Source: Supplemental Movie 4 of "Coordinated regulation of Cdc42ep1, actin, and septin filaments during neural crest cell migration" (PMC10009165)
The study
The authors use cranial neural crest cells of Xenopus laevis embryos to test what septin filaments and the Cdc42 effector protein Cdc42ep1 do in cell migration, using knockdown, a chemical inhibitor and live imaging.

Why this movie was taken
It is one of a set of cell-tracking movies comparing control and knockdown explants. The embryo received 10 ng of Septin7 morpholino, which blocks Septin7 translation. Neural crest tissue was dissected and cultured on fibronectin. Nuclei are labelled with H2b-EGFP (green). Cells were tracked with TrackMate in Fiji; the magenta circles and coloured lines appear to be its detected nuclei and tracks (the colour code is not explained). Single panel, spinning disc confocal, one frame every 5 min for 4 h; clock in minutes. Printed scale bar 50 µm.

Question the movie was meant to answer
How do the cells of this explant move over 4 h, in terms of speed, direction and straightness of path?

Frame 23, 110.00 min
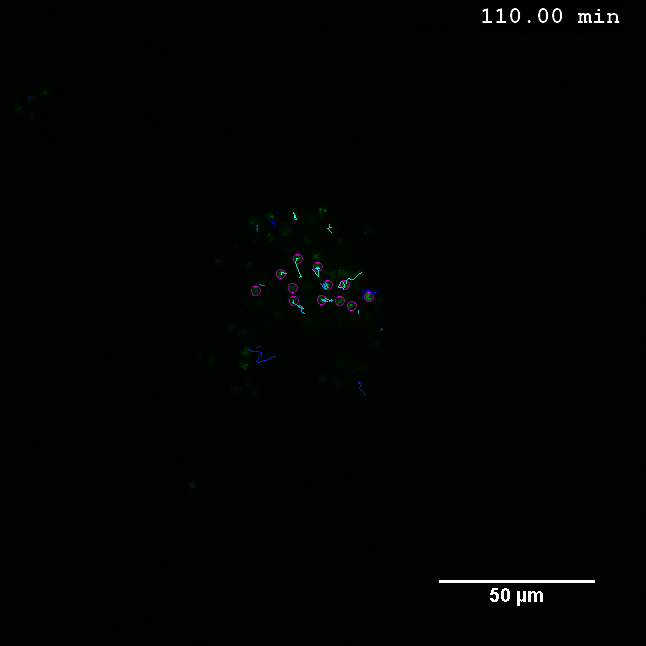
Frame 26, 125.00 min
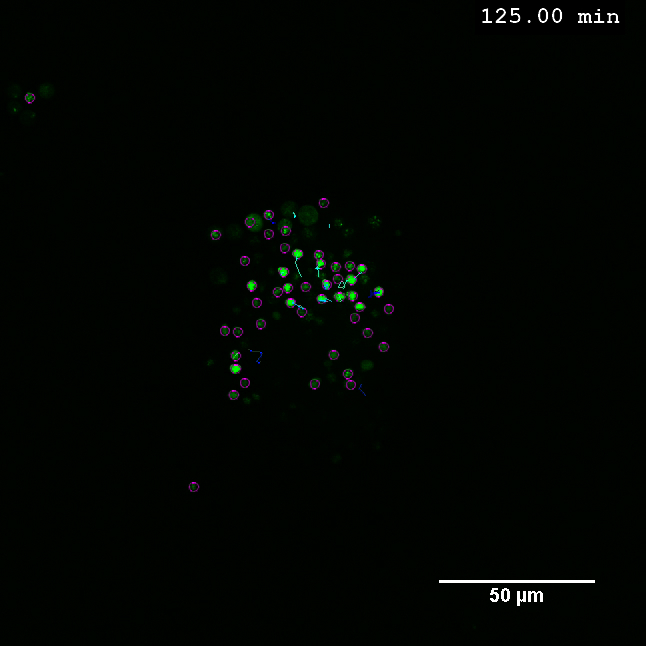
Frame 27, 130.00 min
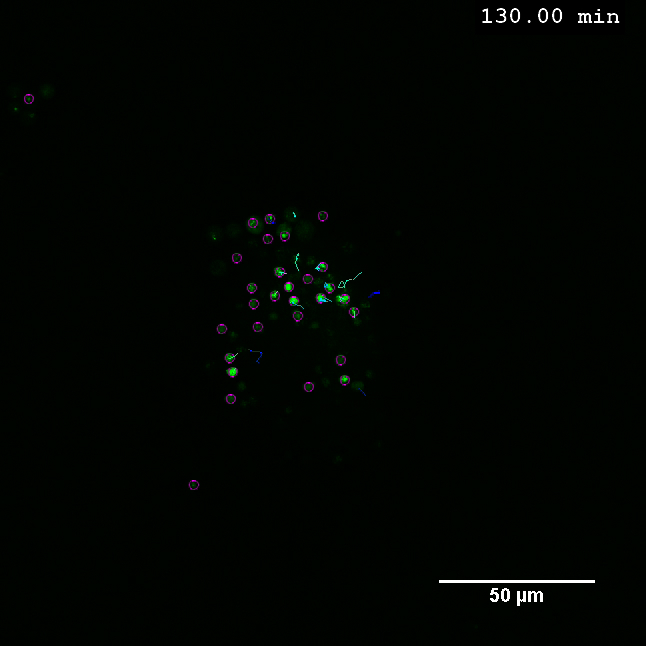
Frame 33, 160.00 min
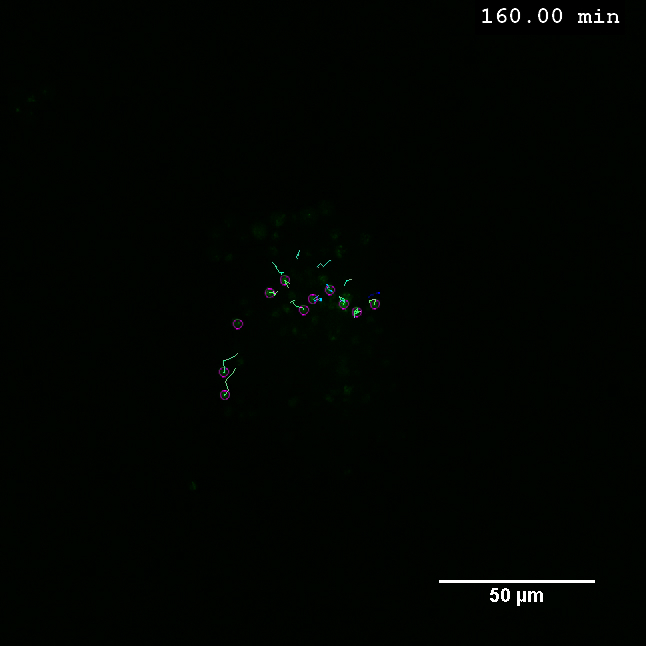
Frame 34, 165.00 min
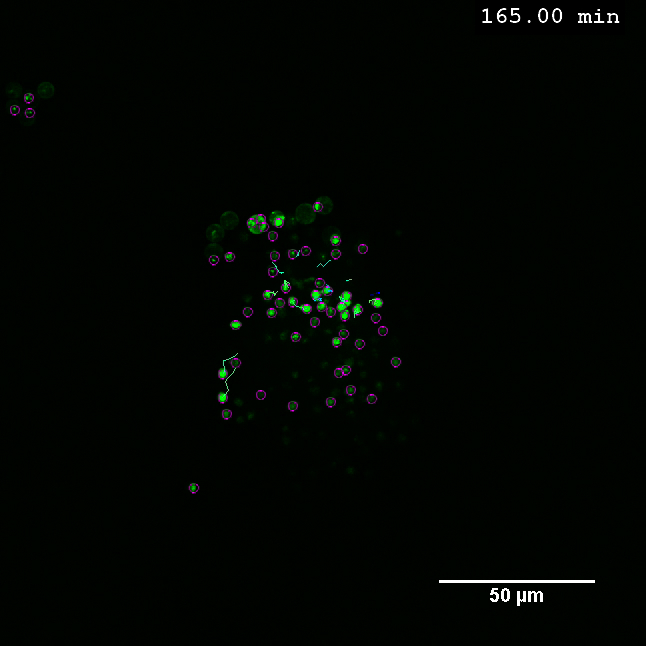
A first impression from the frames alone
Flanks pull back within one 5 min interval and re-spread over tens of minutes. Seen: at 100 and 130 min the trailing flank's nuclei fade and its faint glow draws in, and at 175 min the leading flank does the same. Outer nuclei then creep outward again; the first recovery took about 25 min. The distant detached cells do not shift, so stage drift is excluded. Inference: adhesion fails cooperatively, contractile recoil follows, and the cells re-spread slowly. Septins are known to associate with actin and membrane, so poorly anchored cortical contractility after Septin7 loss is possible but untested. Caveat: overall signal also fluctuates, so a tilt or height change of a layered explant could mimic part of this.

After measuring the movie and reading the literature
Cell clumps lose one flank and jerk away
In one untreated control clump of frog neural crest cells (7 of 41 five-minute steps), and less clearly in one Septin7-knockdown clump, one edge drops out of view while the remaining cells shift a few pixels away from it, so the behaviour does not need Septin7 loss.

Neural crest explants spread on fibronectin as cohesive groups. The first reader saw flanks of the Septin7-morpholino explant pull back within one 5 min frame and recover slowly, and suggested failed adhesion, recoil and a septin link. The mechanism cannot be tested here: only nuclei in one plane are visible.

Something real happens, but it is tangled with focus. The movie dims over frames 9-25 and 26-33 and brightens abruptly at 26 and 34, most simply by refocusing. At 33->34 the right edge jumps 26 px with a horizontal shift of -1 px, so vanished nuclei alone prove little. At the reader's intervals the retained half also slips: -3 px (20->21), -4 px (26->27) and +4 px (35->36), against a usual 0-2 px, while the distant cluster holds. The best case is 35->36: constant landmark brightness, and 20 of 37 left nuclei lost against 12 of 47 right (p=0.012). Against this, the left extent there changes by only 4 px, the other two intervals show no significant left-right loss, and landmarks dim in both. None of the three passes my strict polarity threshold.

The control decides the septin question. In Video3 whole rims vanish at 6->7, 18->19 and 24->25. At 24->25 the dead cells stay fixed; at 18->19 they move with the explant and are no control. By a common test 7 of 41 control intervals qualify, all with slip away from the lost side, against 4 of 48 in the knockdown, 2 with a slip. The rim lost at 6->7 needs 30-35 min to return. In Video5 only 1 of 4 qualifying intervals slips, and the vivid 44->45 fails the polarity test; in Video6 two slips go the wrong way. Outside the control 3 of 5 slips point away. Steady rightward drift of the control could produce part of its alignment; that chance level was not simulated. With one explant per condition rates cannot be ranked, but the behaviour does not need septin loss.

The best reading is that a flank loses grip, the explant slips or peels, and cells re-spread; focus change explains part of the apparent pull-back.

The paper uses these movies for speed, persistence and rose plots; I found no mention of abrupt retraction in the passages read. Rear contraction of whole groups is known in this tissue, so this is a new case of a known kind. Slips and focus steps may both enter the TrackMate data; whether they alter the published comparison was not tested.

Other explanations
1) Focus drift and refocus alone (about 0.2): real here (dimming frames 9-25 and 26-33, brightening at 26 and 34), and able to change edge extent by 26 px. Against: little horizontal shift at refocus steps (0, -1 px), constant landmark brightness at 35->36 and at Video3 24->25. For: two of the reader's three intervals dim the landmarks; Video6 events have no consistent slip. 2) Tilt or rolling of the explant without adhesion failure (about 0.1): fits loss plus slip; needs a z-stack. 3) Steady migration plus rear cells lost from view (part of the control result): would give slip away from the loss; against, events move 3.3 px per interval in x versus 1.5 elsewhere (23 px in 7, 50 px in 34) and some slips are off the drift axis. 4) Stage drift: excluded as whole cause where landmarks hold, not checked at every event. 5) Mechanical or flow disturbance (about 0.05): not testable. 6) Septin7-specific weak anchoring (about 0.05): the control has 7/41 against 4/48; one explant each, so no rate comparison.

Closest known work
PMC7423382 (opened, passages), nearest: Xenopus neural crest groups have an edge actomyosin cable whose contraction at the rear drives forward movement (summarising Shellard et al. 2018, PMC6218007, not opened). Same: tissue and group-scale contraction. Differs: chemotaxis and cells intercalating from the rear; no sudden flank loss in the passages read. Left as new: only the abrupt, episodic form, in one control explant. PMC8786814 (opened, passages): theory in which one edge of a cohesive cluster dewets while the other wets; continuous, no sudden events. PMC12822358 (opened, passages): rear contraction again; nothing on recoil returned. PMC4786774 (opened, passages): cadherin-11 aids neural crest adhesion to fibronectin. PMC11285874 (abstract opening only): aggregate spreading. Stick-slip aggregates are a lead from memory; search did not find the paper.

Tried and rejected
Whole-image brightness: dominated by focus. Log-scaled detection in halves: many noise detections. Radius by octant: unstable with stray nuclei. Used instead: thresholded nuclei outside landmark areas, best rigid shift, unmatched fraction, permutation of polarity. The threshold was loosened from lost>=25%, p<=.01 (main 2, control 6; Video5 3, Video6 3) to >=22%, p<=.02 (4, 7, 4, 4); under the strict one none of the reader's three intervals passes. Not run: chance level of slip direction given steady drift; landmarks at every event; Movies 7 and 8.

